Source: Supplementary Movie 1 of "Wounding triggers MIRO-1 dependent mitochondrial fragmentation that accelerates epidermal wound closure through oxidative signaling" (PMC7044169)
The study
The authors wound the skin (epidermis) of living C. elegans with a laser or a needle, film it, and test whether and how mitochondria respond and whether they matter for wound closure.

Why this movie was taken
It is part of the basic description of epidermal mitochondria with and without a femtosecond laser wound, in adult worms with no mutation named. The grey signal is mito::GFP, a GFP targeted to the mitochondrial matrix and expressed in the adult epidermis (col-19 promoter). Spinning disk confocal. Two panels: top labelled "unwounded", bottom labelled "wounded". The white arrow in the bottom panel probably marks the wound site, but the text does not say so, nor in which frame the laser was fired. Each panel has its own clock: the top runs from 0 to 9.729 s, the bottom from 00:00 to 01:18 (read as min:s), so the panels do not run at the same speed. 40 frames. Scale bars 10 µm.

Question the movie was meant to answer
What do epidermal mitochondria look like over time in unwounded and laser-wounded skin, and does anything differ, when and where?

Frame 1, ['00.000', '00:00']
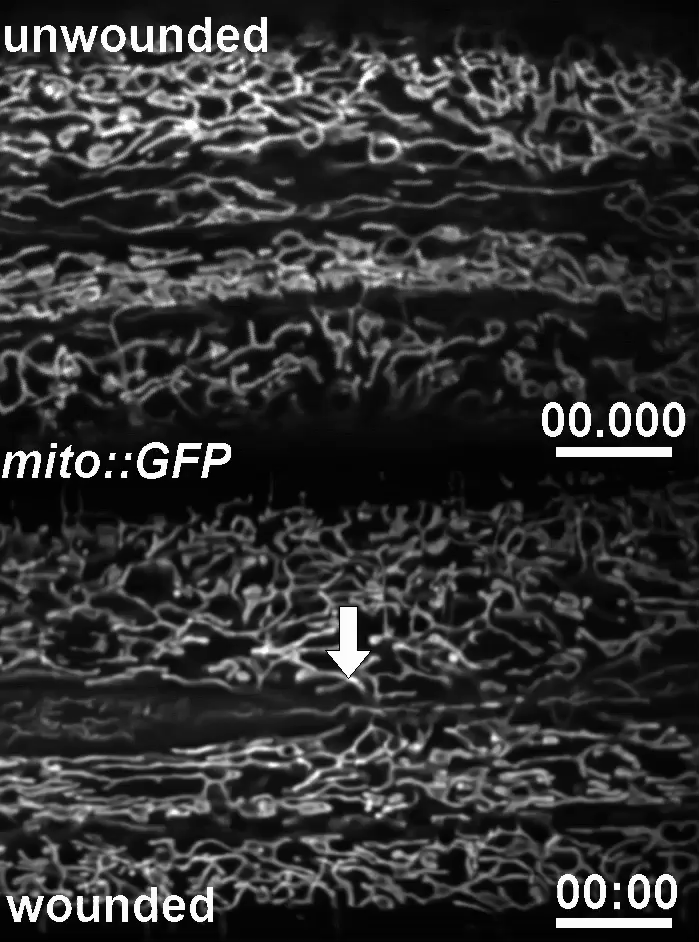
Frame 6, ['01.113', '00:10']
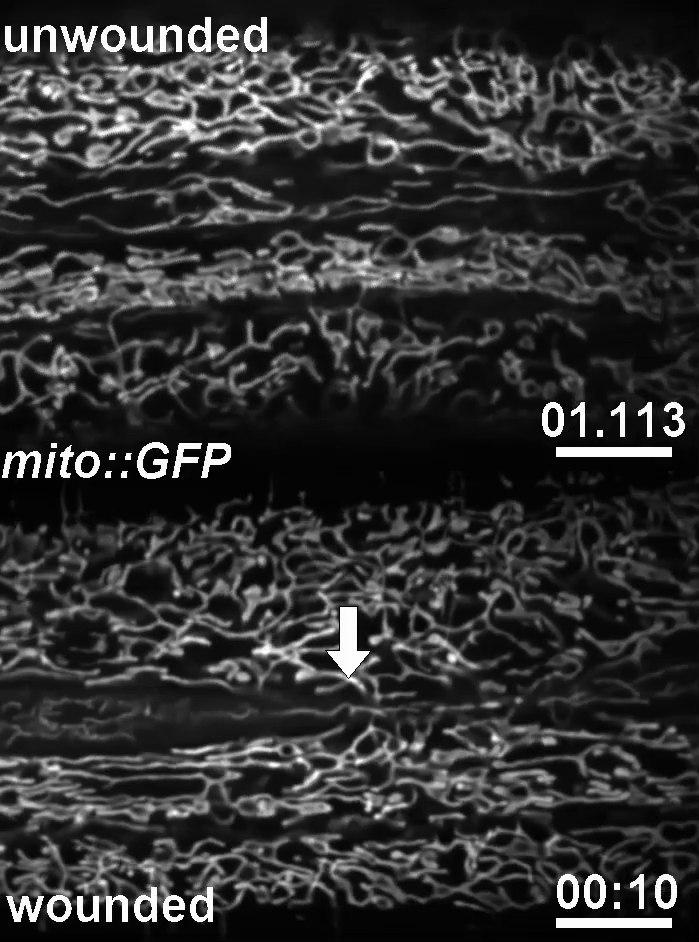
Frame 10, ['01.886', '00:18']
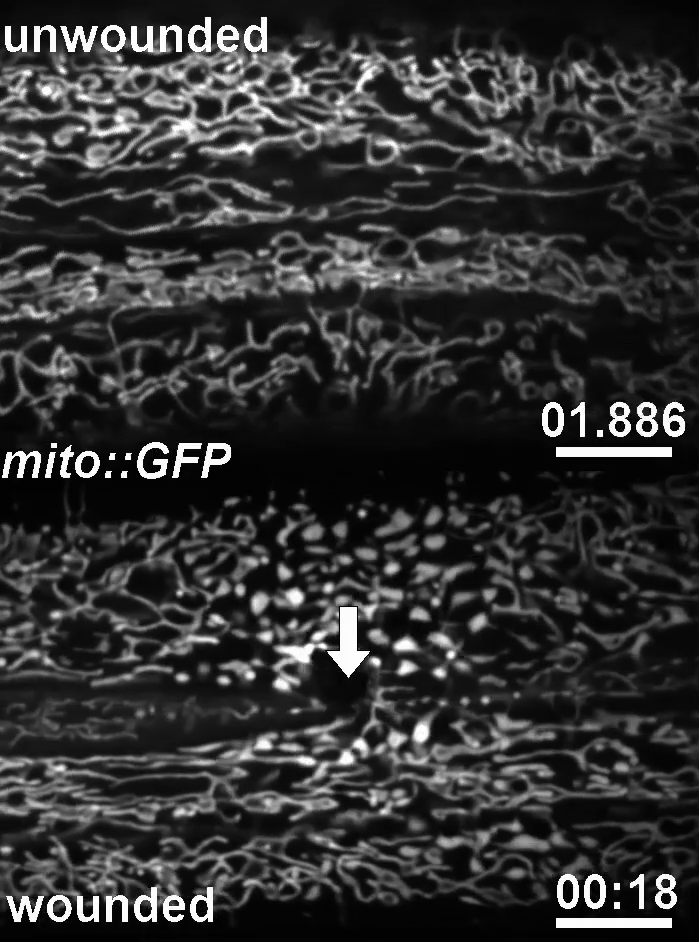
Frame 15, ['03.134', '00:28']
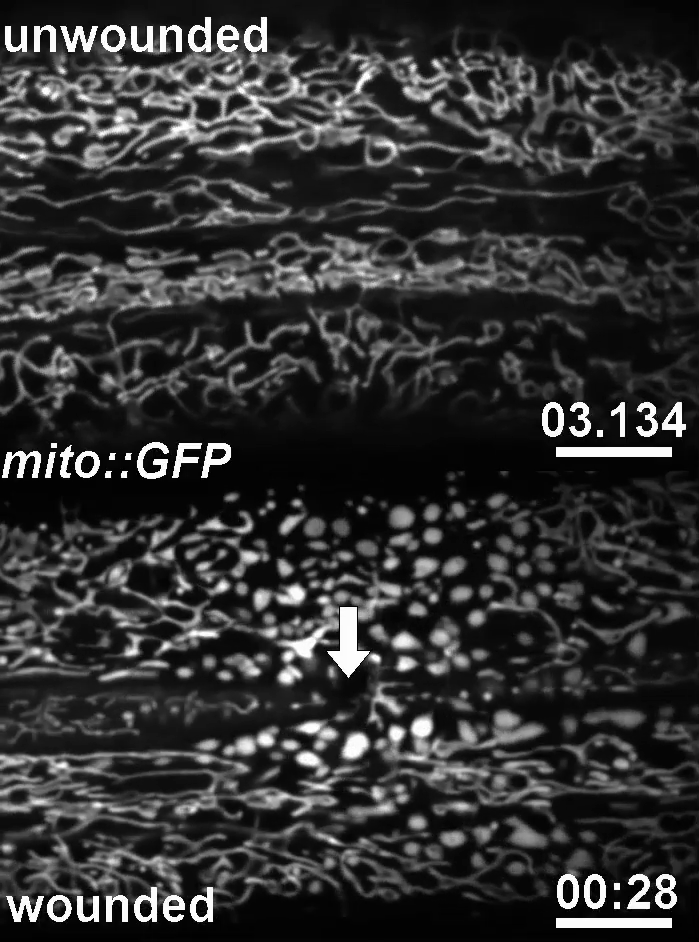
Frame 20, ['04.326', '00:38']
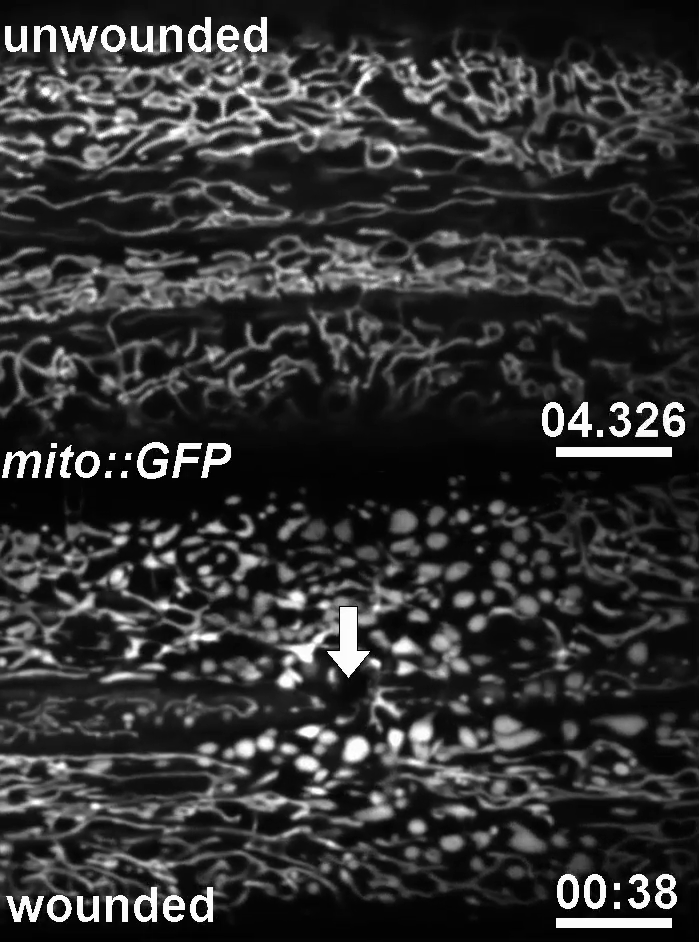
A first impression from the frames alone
Mitochondria across the dim band respond seconds later than more distant mitochondria on the first side. Seen: at 00:12, one sample after the hit, mitochondria on one side are already short bodies out to roughly 10 µm or more. Tubules just across the band, nearer the gap, are still mostly continuous; they begin to bead at about 00:16-00:18 and convert strongly by 00:20. Distance alone cannot order these events. Inference: the band, perhaps seam or another compartment, delays the trigger, or the laser opened only one compartment. The delay could then measure how a wound signal crosses between epidermal compartments. A difference in depth or in calcium stores is an alternative.

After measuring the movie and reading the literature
Skin mitochondria near a wound react unevenly
In one laser-wounded worm, skin mitochondria up and to the left of the wound rounded up within about 2 seconds, while closer ones across a dim lengthwise band took about 4 to 8 seconds; to the right of the wound the gap was only about 2 seconds, and the cause is untested.

What cannot be tested here comes first. The movie has one wound, one optical plane, no membrane marker and no calcium signal, and no second femtosecond wound was available. Of five other movies opened, one wild-type UV wound could be measured, and it was mixed: a lag across the band on its left half, none on its right, with the band itself not slow.

What is seen is this. The laser hit falls between 10 and 12 s and the hole opens on the upper flank of a dim lengthwise band. By 12 s, mitochondria 7-12 µm up and to the left are already short round bodies (.37 or .72 of their area, by threshold). Tubules only 3-7 µm away across the band on the same half are still continuous, start to swell at 16-18 s and are mostly round by 24 s. Distance alone cannot give that order. The other half is different. Upper-right tubules start at 14 s and lower-right ones at about 16 s at the sensitive threshold, a gap of about 2 s, and distant upper-right tissue has no clear lead over near lower-right tissue. So the reader's timing is right for the left, but "one side against the other" is too broad. The patch-correlation measure agrees at 16 s for all 15 wound centres, yet at 12 s it goes the other way on the right and for 2 of 4 pooled centres. Pulled tubules probably explain that. The unwounded panel is flat.

The lower side also responds less, not only later, and a patch 17-24 µm away at the lower edge swells early. These facts, with the slow start of the upper right, count against a simple barrier.

The band is probably seam, by comparison with the junction-marked strip in Supplementary Fig. 1b; that is inference. A seam that slows the signal and a hit tilted up-left are about equally likely, with local differences in tubule sensitivity behind them. hyp7 is one syncytium on both sides (established knowledge), so a route around is also open.

The paper shows this recording at 0, 10 and 60 s and reports farthest distance, not onset by side. A worm study images calcium beside labelled seam cells, but its figure was not seen, nor was the 2011 calcium paper. The finding is worth a direct test, with wounds on each flank, a junction marker and fast calcium imaging, but no more than that.

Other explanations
1. (b) Unequal hit or depth: damage or stress tilted up-left. About 35%. For: up-left responds first and most, right half starts later on both flanks, hole lies on the upper flank. Against: near-lower tubules are in focus in the same plane and only 3-7 µm away. Single plane, so depth is untested.

2. Local sensitivity of the tubules or their calcium stores: about 25%. For: the lower side responds less as well as later; patchy lower-edge response; one resistant strip in Movie 2. Against: near-lower tubules do convert strongly in the end, .74-.93 at lower-left 3-7 µm by 24 s.

3. Artefact (drift, splice, bleaching) or distance alone: about 5%. Drift and the flat unwounded panel argue against artefact. Distance alone fails on the left, but would nearly do on the right. Pull on near-lower tubules at 12 s disturbs the correlation measure.

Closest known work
Nearest opened: PMC7044169 (source; passages and figures above). Same phenomenon and same recording; reports extent and MIRO-1/calcium dependence. Left as new: only the uneven onset in this one wound.
PMC7043892 (keyword passages opened; figures not seen): 405 nm wounds in lateral epidermis left or right of the seam, calcium imaged with seam labelled. No delay across the seam in the passages read; its Fig. 1B might show one.
PMC7855202 (review, passages opened): calcium in milliseconds to seconds, fragmentation in seconds; cites Xu and Chisholm 2011 on epidermal calcium spread, which I did not find or read and which could hold this.
PMC3629559 (abstract only): fly embryo wound calcium wave through gap junctions over several cell rows. Same kind of idea, different tissue and readout.

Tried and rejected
My first version said the lag appeared on both halves without measuring it; the split shows it is strong on the left and about 2 s on the right at the sensitive threshold, so that claim is withdrawn. The 8-10 s lag is kept only as an upper estimate, since it changes with threshold. The roundness measure fluctuates between frames because touching bodies merge. Correlation alone is rejected at 12 s because pulled tubules count as changed. An opening (thickness) measure was weaker and at lower 3-5 µm rose at once at 12 s (.57 to .75), against the delay, in a small pulled region. Movie 5 looked like a repeat by eye but was mixed when measured.

